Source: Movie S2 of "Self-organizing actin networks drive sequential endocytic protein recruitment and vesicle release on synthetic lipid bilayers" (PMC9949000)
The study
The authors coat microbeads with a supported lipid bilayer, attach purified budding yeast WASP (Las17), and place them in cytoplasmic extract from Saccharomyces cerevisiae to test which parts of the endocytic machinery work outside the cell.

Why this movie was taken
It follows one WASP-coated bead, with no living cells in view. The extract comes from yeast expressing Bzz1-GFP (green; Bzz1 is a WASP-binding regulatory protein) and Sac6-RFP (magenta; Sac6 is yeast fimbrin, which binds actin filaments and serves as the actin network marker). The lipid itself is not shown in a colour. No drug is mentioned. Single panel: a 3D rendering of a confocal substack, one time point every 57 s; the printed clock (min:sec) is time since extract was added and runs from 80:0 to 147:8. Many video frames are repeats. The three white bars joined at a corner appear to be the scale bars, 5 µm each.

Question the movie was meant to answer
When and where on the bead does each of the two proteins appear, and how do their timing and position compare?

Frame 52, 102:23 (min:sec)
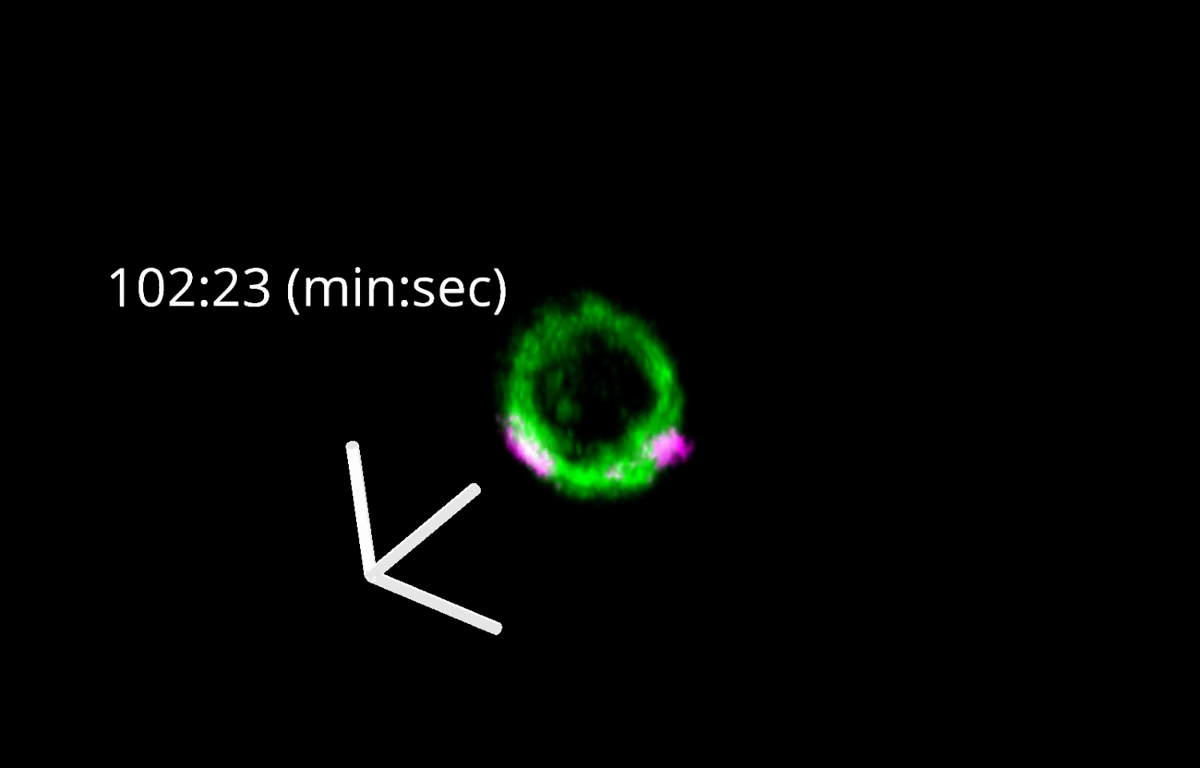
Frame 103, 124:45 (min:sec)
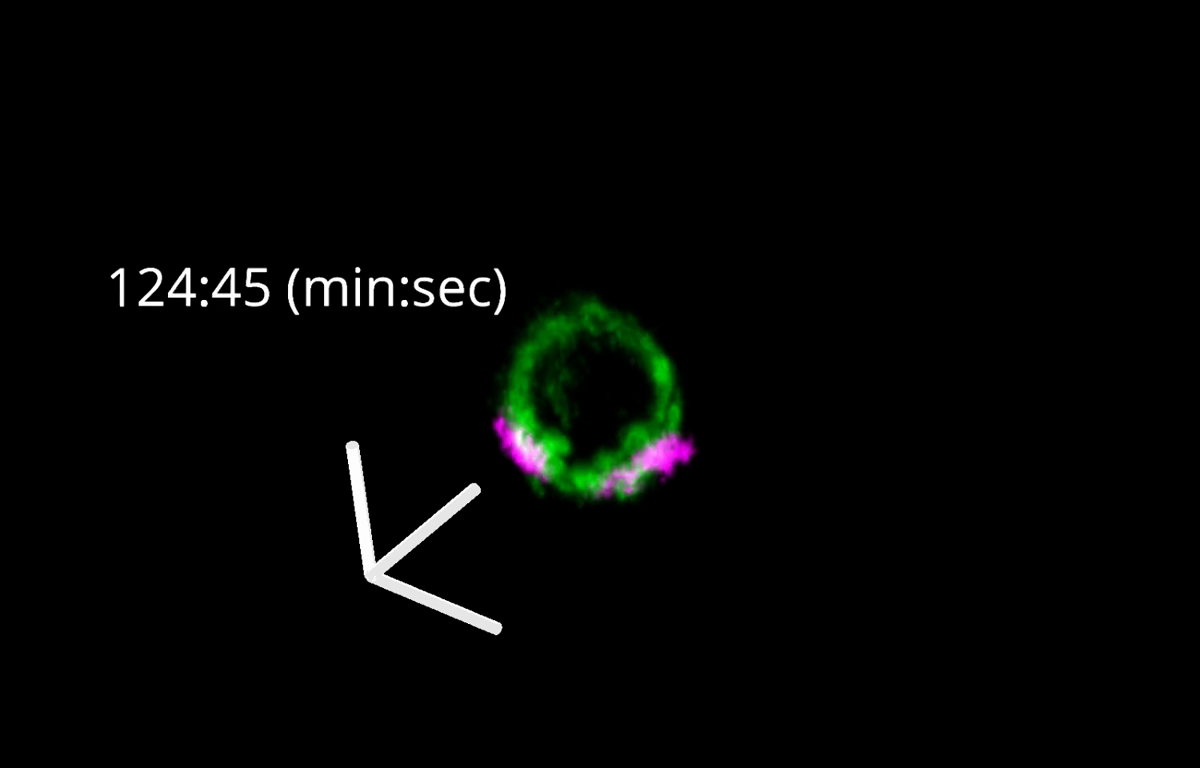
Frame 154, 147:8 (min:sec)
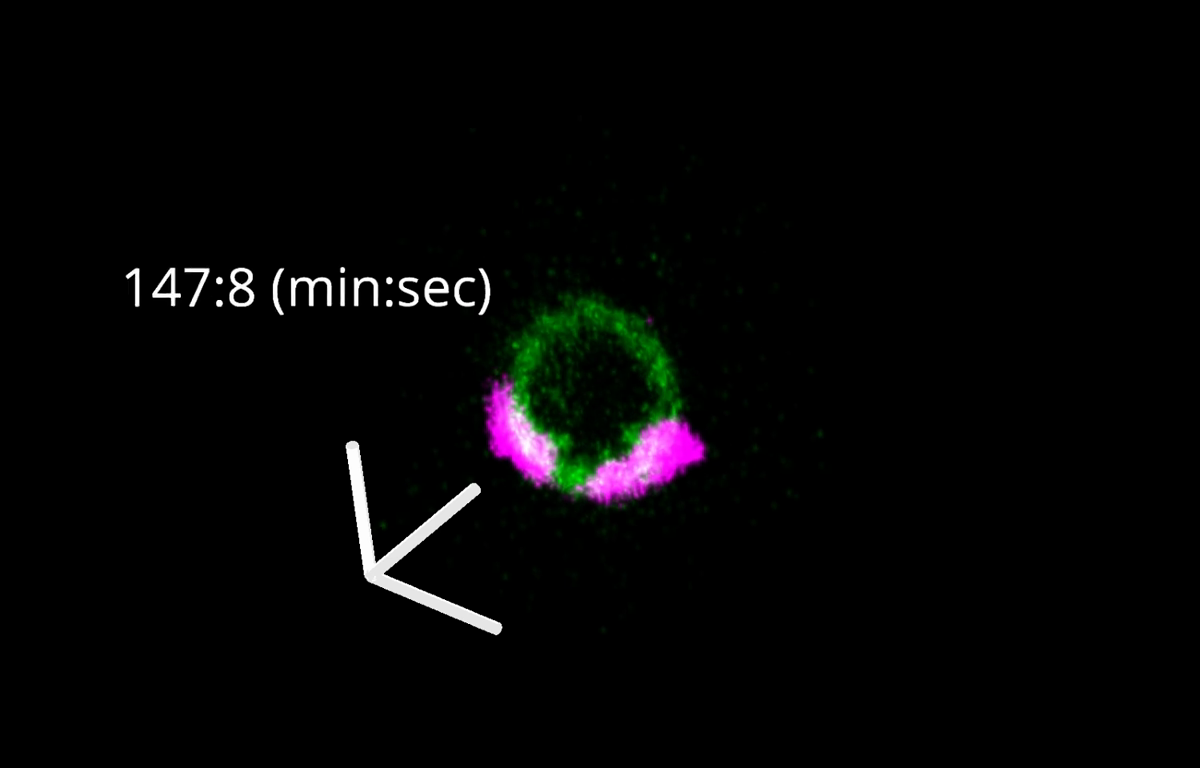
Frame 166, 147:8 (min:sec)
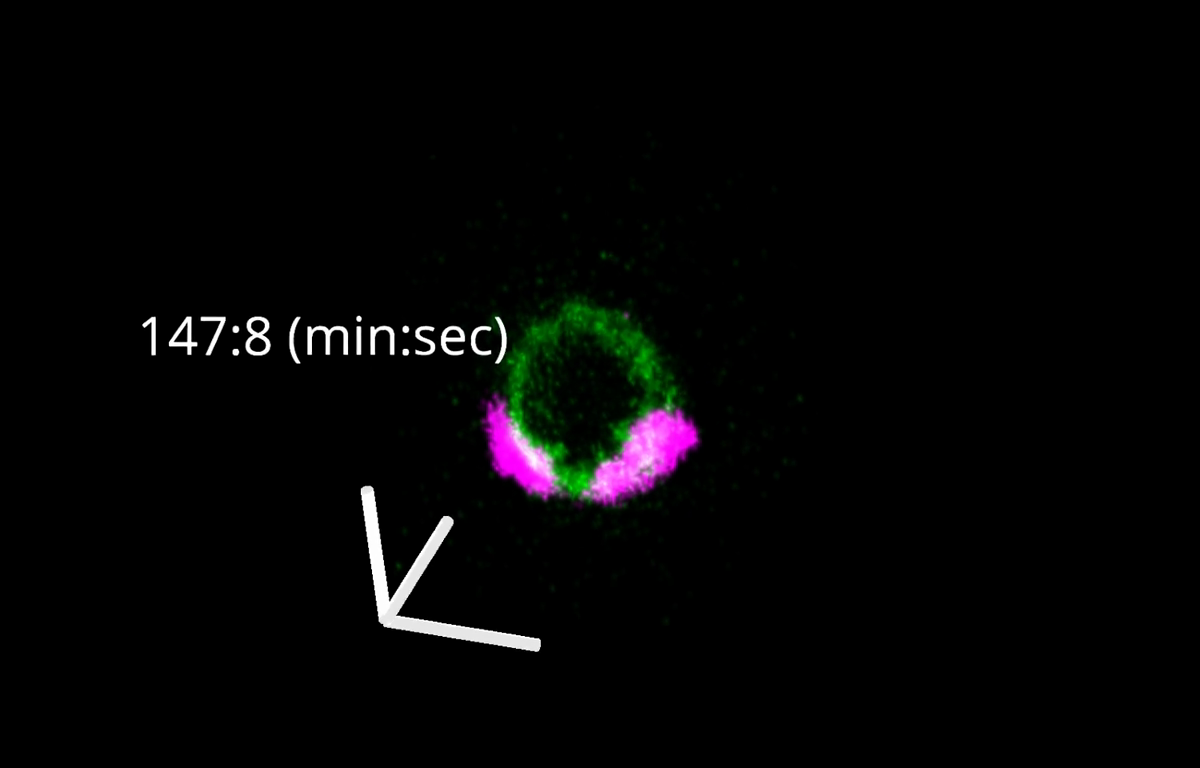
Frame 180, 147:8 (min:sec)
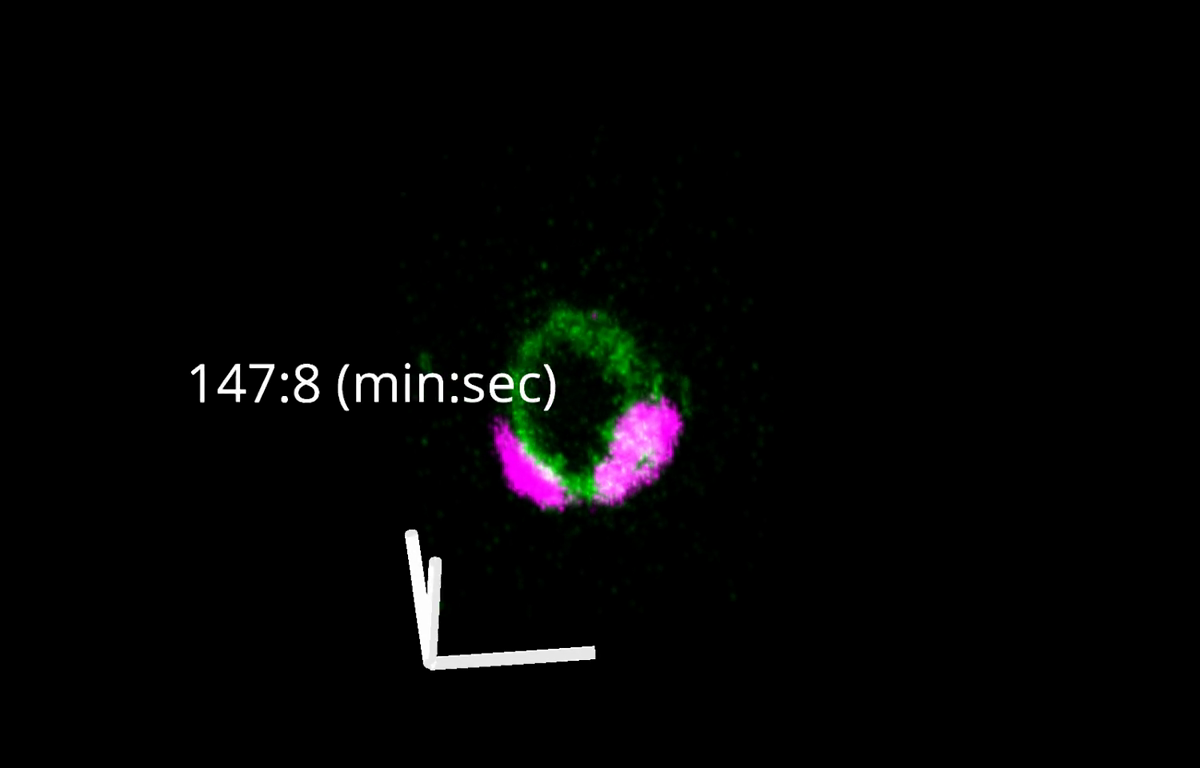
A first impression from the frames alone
A narrow gap stays refractory to actin although networks lie on both sides and it keeps Bzz1 well. Frames: the second network spreads to the edge of the gap and the first borders its other side, yet no thick Sac6 bridge forms by 147 min. The gap holds clear Bzz1 and, by the earlier notes, loses less Bzz1 than the patch-free side. The later turn shows the gap from many angles with little Sac6. If filament edges simply primed neighbouring Las17, this strip should be among the easiest to fill. Inference: the gap may lack active Las17 or a partner, hold Bzz1 in a form not coupled to nucleation, be depleted locally of actin or Arp2/3 by its neighbours, or have a bilayer defect. It is the strongest local evidence here that Bzz1 abundance and network formation can separate.

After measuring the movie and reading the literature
A gap between two actin patches stays open
On one WASP-coated bead, a narrow strip between two thickening actin patches stays almost free of the actin marker for about 30 minutes, but another patch edge facing open surface also barely moves, so the movie does not show that the strip itself resists actin.

Two patches of Sac6-marked actin grow on the Bzz1-rich half of one WASP-coated bead. The first reader saw a Bzz1-positive strip between them and proposed that it resists actin. All that follows rests on 1 gap, 1 bead, 1 movie.

Two tests run since my first report go against what I wrote there. I had said that the gap steadily closes. At the dimmest usable threshold its width does not change from 104 to 126 min (25 degrees at both ends); dim Sac6 had already reached the edge and then brightened. Simply multiplying the frames at about 126 min by 2 to 5 reproduces most or all of the later narrowing. So the strip is better described as nearly fixed, about 20 degrees wide, until 143 min. The last two time points show a much narrower gap and a faint strand of Sac6, but they are also the sharpest frames, so a late closure is possible, not established.

The strip keeps Bzz1 better than the patch-free side, but no better than the wall under the patches. Retention belongs to the whole Bzz1-rich half. These are display values from processed, partly saturated images.

Does the strip resist actin? The movie cannot tell. Both gap-facing edges nearly stall, but so does one of the two edges facing open surface. Stalling is therefore not special to the gap. The best point for the first reader is the first patch: its free edge spreads about 12 degrees, clearly more than brightening gives, while its gap edge moves about 2 degrees more than brightening gives. A local shortage of active Las17, or depletion of actin between neighbours, would do this; the latter is known from reconstituted networks on patterned surfaces. None of these components is visible here.

Repeats are lacking. Movie S7 has a similar dark arc between patches, which brightens late, but I did not run the brightening test on it. Other opened movies have no measurable pair.

The source paper pictures this gap in Figure 2D without comment. It already shows that Bzz1 can be present without Sac6, in time and on whole beads (Figure S6C). One bead in that figure carries a continuous Sac6 ring, so complete coverage does happen.

My reading: slow general spreading that left two patches unjoined (about 60 percent), with a locally resistant or depleted strip a live minority view. Images of Las17 and lipid, and longer movies of many gaps, would decide.

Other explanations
1. A strip that truly resists actin (less active Las17, a missing partner or a diffusion barrier): about 0.15. For: near-fixed edges and the free/gap asymmetry of the first patch. Against: one free edge also stalls; red rises in the strip at the end. A total lack of WASP is unlikely because Bzz1 needs WASP. Needs Las17 and lipid images; cannot be run.

2. Local depletion of actin or Arp2/3 between two patches: about 0.15. Known in principle: networks 6 um apart grow slower than those 25 um apart (PMC5608943). Fits a gap-side stall, but does not explain the stalled outer edge of the second patch. Needs monomer label.

3. Hollow network cut by the imaged slab, with joining outside the slab: about 0.05. The paper describes tube-like tails (Movie S1); this bead has no tail. Cannot be excluded from a substack.

4. Actin present without Sac6: about 0.05. Not testable here; phalloidin appears only in a separate static experiment (S1B legend).

Steady closure by spreading, my first reading, is no longer preferred: the late part is matched by brightening and the dim edge did not advance in 104-126 min.

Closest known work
Nearest is the source, PMC9949000 (opened): same bead; reports Bzz1 without Sac6 in time and on whole beads, and pictures the gap. Left as new: only the measurement that the strip's dim edges stay nearly fixed between patches for tens of minutes.
PMC5608943 (opened, passages): neighbouring reconstituted networks slow each other by monomer depletion; differs in flat patterned bars and in measuring network growth rate, not sideways closing.
PMC11648614 (opened, one passage returned): N-WASP prewetting on supported bilayers; a possible source of uneven nucleator, not tested here.
PMC2738636 (abstract only): symmetry breaking of actin networks on beads.
PMC10235984 (published version): not in the open collection.

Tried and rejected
Steady narrowing at 0.40 deg/min: withdrawn; it mixed brightening, threshold choice and two atypically sharp last frames. Second patch advancing into the gap in 104-126 min: seen at thresholds 40 (0.48 +/- 0.14) and 100 (0.49 +/- 0.22), but absent at 20 (-0.06 +/- 0.20), so it is filling behind a dim front. A Bzz1 dip in the gap: unproven, as a similar dip lies opposite (112 and 288 deg), as slab projection would give. Joined components in turning views: unreliable because of scale bars and overlap. First circle fits wandered and were replaced by registration. Bzz1 ratios are not protein loss: starting values are saturated and GFP was probably bleach corrected. The gain test uses clipped display pixels (about 10 percent of bright pixels at 125 min, 38 percent at 146), so it is approximate.

